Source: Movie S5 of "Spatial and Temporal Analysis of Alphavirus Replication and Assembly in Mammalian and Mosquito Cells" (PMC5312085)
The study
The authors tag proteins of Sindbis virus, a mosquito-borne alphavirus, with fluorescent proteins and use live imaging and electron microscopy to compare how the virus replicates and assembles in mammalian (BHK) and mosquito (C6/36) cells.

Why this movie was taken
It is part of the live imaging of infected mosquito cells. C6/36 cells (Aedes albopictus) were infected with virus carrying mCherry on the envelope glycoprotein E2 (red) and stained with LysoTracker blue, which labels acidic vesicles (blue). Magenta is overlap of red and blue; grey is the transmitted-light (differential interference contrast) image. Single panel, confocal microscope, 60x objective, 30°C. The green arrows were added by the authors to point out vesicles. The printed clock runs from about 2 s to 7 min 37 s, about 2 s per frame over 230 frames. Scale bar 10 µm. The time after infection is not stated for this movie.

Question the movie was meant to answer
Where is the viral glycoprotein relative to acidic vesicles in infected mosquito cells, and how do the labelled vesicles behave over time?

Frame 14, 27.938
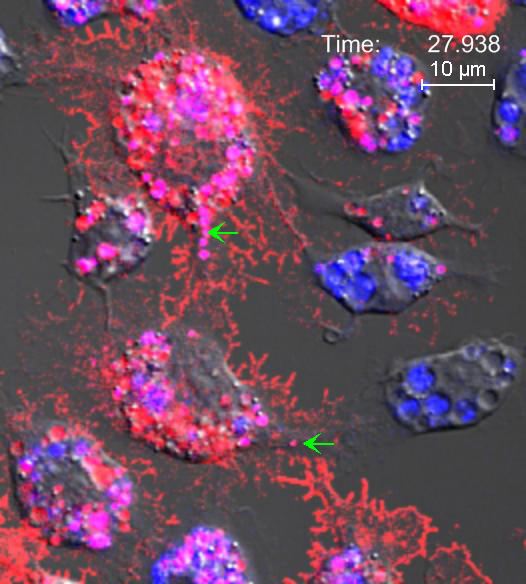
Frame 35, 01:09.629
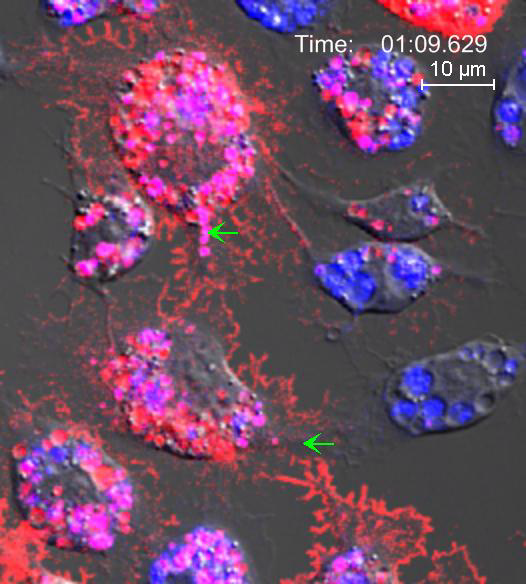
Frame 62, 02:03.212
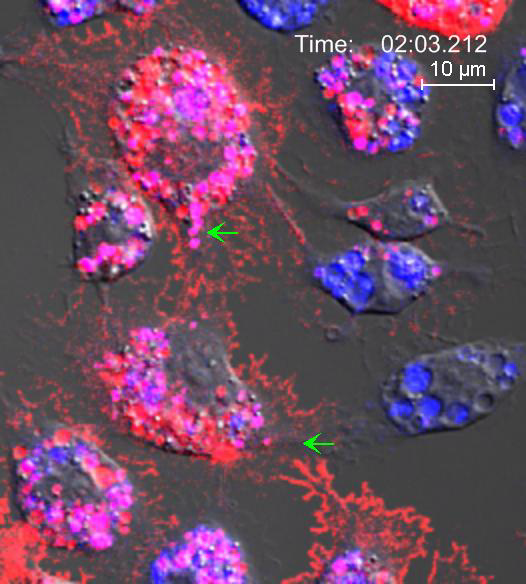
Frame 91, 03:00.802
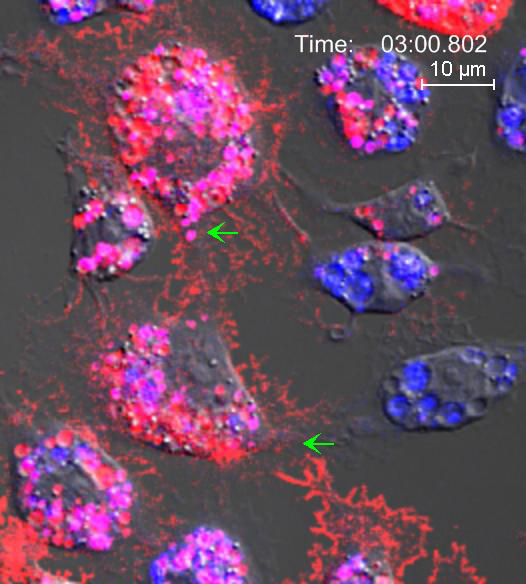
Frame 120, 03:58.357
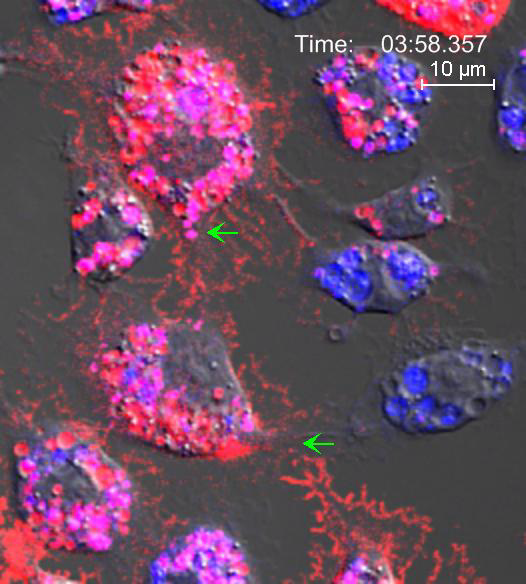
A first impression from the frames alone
E2 spot at the end of an E2-coated line advances until it reaches an E2-poor cell, then stops. Frames: an E2 spot with little LysoTracker moves outward over several minutes. From about frame 62 to 118 it often sits at the very end of an E2-lined stretch of the bridge. It slows and stops at the neighbour's margin, and the neighbour's vacuoles gain no clear E2. Inference: besides cargo carried along a ready-made bridge, this could be the bulbous tip of an E2-coated extension growing along an older fibre until it makes contact. The notes treated it mainly as cargo. Tip growth and cargo transport would imply different routes of cell-to-cell spread. Established: the notes cite work in which long alphavirus-induced extensions contact other cells. Not shown: virions, entry or a motor.

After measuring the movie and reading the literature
Viral protein spot travels along a cell bridge
In one case in one movie, a spot of viral envelope protein slid for about seven minutes along a thin strand already joining two mosquito cells, left the virus-coated part of the strand behind, and slowed near the edge of a neighbouring cell holding little viral protein.

A thin strand joins the infected mosquito cell most loaded with viral envelope protein (E2) to a vacuole-rich neighbour holding little. The first reader saw an E2 spot advance to the neighbour and asked whether it was the tip of an E2-coated extension growing until contact. This is one spot on one bridge; no actin, membrane or capsid label exists, so cause and cargo are untested.

The movement is real. A kymograph shows an unbroken diagonal, 6.8 µm in all, with directed statistics. A blind survey ranked this spot first of 178. Background drift is at most 0.3 px. Speed falls from about 1.6 to 0.9 and then 0.3 µm/min near the neighbour, whose margin itself came about 0.8 µm closer. That is slowing, not a proven stop.

The growing-tip reading fails on two measurements. The strand already reached the neighbour in transmitted light in frames 1-40, while the spot was only half way. And the E2 coat does not lengthen with the spot: it ends at 93-96 px early and late; the spot moves inside it, reaches its end at about frame 110, and leaves. E2 behind the spot falls from 94 to about 10 units while the spot keeps 64-98. Another filopodium here seems to grow with its E2 line, a noisy and therefore weak positive control.

Several results do not fit neatly. The outer strand fades in transmitted light in frames 60-115. The visible end and the spot coincide at 101-130; the end then runs ahead, but after frame 181 the detected end lies behind the spot. During departure the E2 line briefly measures longer, because the spot is still joined to it. The spot merges with a second punctum and later dims by about half, so one-particle identity is unproven.

Cargo on a ready-made bridge remains the best reading (about 70%). Its blue signal is like ordinary filopodial E2, far below an acidic vesicle. Rearward flow in a protrusion of the neighbour is possible: the early speed fits published actin flow, the later speeds are lower, and another alphavirus only diffused on HeLa protrusions. Uptake could not be tested.

The authors state that virions pass directly between mosquito cells, but in the text read and Fig 7J they neither show nor measure this event. The same group reported particle trafficking between mammalian cells. No second case turned up in the three movies surveyed; two more were only glanced at. A new case of a known kind.

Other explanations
1. Bulbous tip of a growing E2-coated extension (first reader): about 10%. For: spot and DIC end coincide at frames 101-130, and in 181-230 no DIC strand is detected beyond the spot. Against: strand in place at frames 1-40; spot 42 px, then 5-17 px, behind the DIC end up to frame 100, and 8.7 px behind it at 131-150; the coat is left behind. Another filopodium in this movie appears to grow with its E2 line (2.5 to 6.2 µm, frames 95-129), but the readout is not monotonic (3.4 at frame 85, 2.5 at 114), so it is a weak positive control.
2. Strand broken or detached, then re-extending along the old path with the punctum attached: about 8%. Fits the DIC gap; does not fit outward motion in frames 10-60 within an intact strand.
3. Bulk sliding of the strand or the neighbour reeling it in: about 7%. For: the visible proximal DIC end shifts outward and the neighbour's margin moves. Against: the coat end is fixed before and after. Texture shifts were inconsistent (-8 to +11 px), so not excluded.
4. Focus artefact or separate puncta mistaken for one: about 5%. Against: continuous monotonic diagonal beside a stationary coat end. Focus may explain the temporary DIC loss, and the merge leaves identity open.

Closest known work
Nearest: PMC4690852 (opened). Same mCherry-E2 Sindbis virus; reports 'fluorescent single-particle trafficking between two cells' with budding at filopodia, in BHK cells (Fig 6-3, Video S5B, not viewed). Left as new: a measured example in mosquito cells, with speed, directedness and the spot leaving a fixed E2 coat.
PMC5312085 (source, opened): general statement of direct particle transport between C6/36 cells, not measured or tied to S5.
PMC5158078 (opened): alphavirus-induced intercellular extensions exclusively from infected cells, flattened virus-rich tips, no transfer of labelled E2 membrane; Vero and other mammalian cells.
PMC11796390 (opened): viral determinants of those extensions and tip attachment; mammalian cells.
PMC2518865 (opened): HPV-16 carried along filopodia by actin rearward flow at 2.2 ± 0.8 µm/min; flow 1-5 µm/min. It also reports only diffusion of added Semliki Forest virus, an alphavirus, which counts against surfing here.
Sherer et al. 2007: seen only as a reference, not opened. PMC4488468 (dengue cell-to-cell spread in C6/36): abstract only.

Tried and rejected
Texture-shift test for strand sliding: inconsistent (-8 to +11 px), not used. Neighbour edge from a blue threshold: failed in most frames (zeros); registration used instead. Single-pixel blue at the spot looked about twice that of level-matched pixels in three of four windows; with local background removed it is ordinary. Control filopodium: lengths fluctuate, supportive only. Neighbour E2 as an uptake readout: no trend, but one small spot would not be detectable and no positive case was shown, so it does not count as evidence of no uptake. First script failed on a missing module.

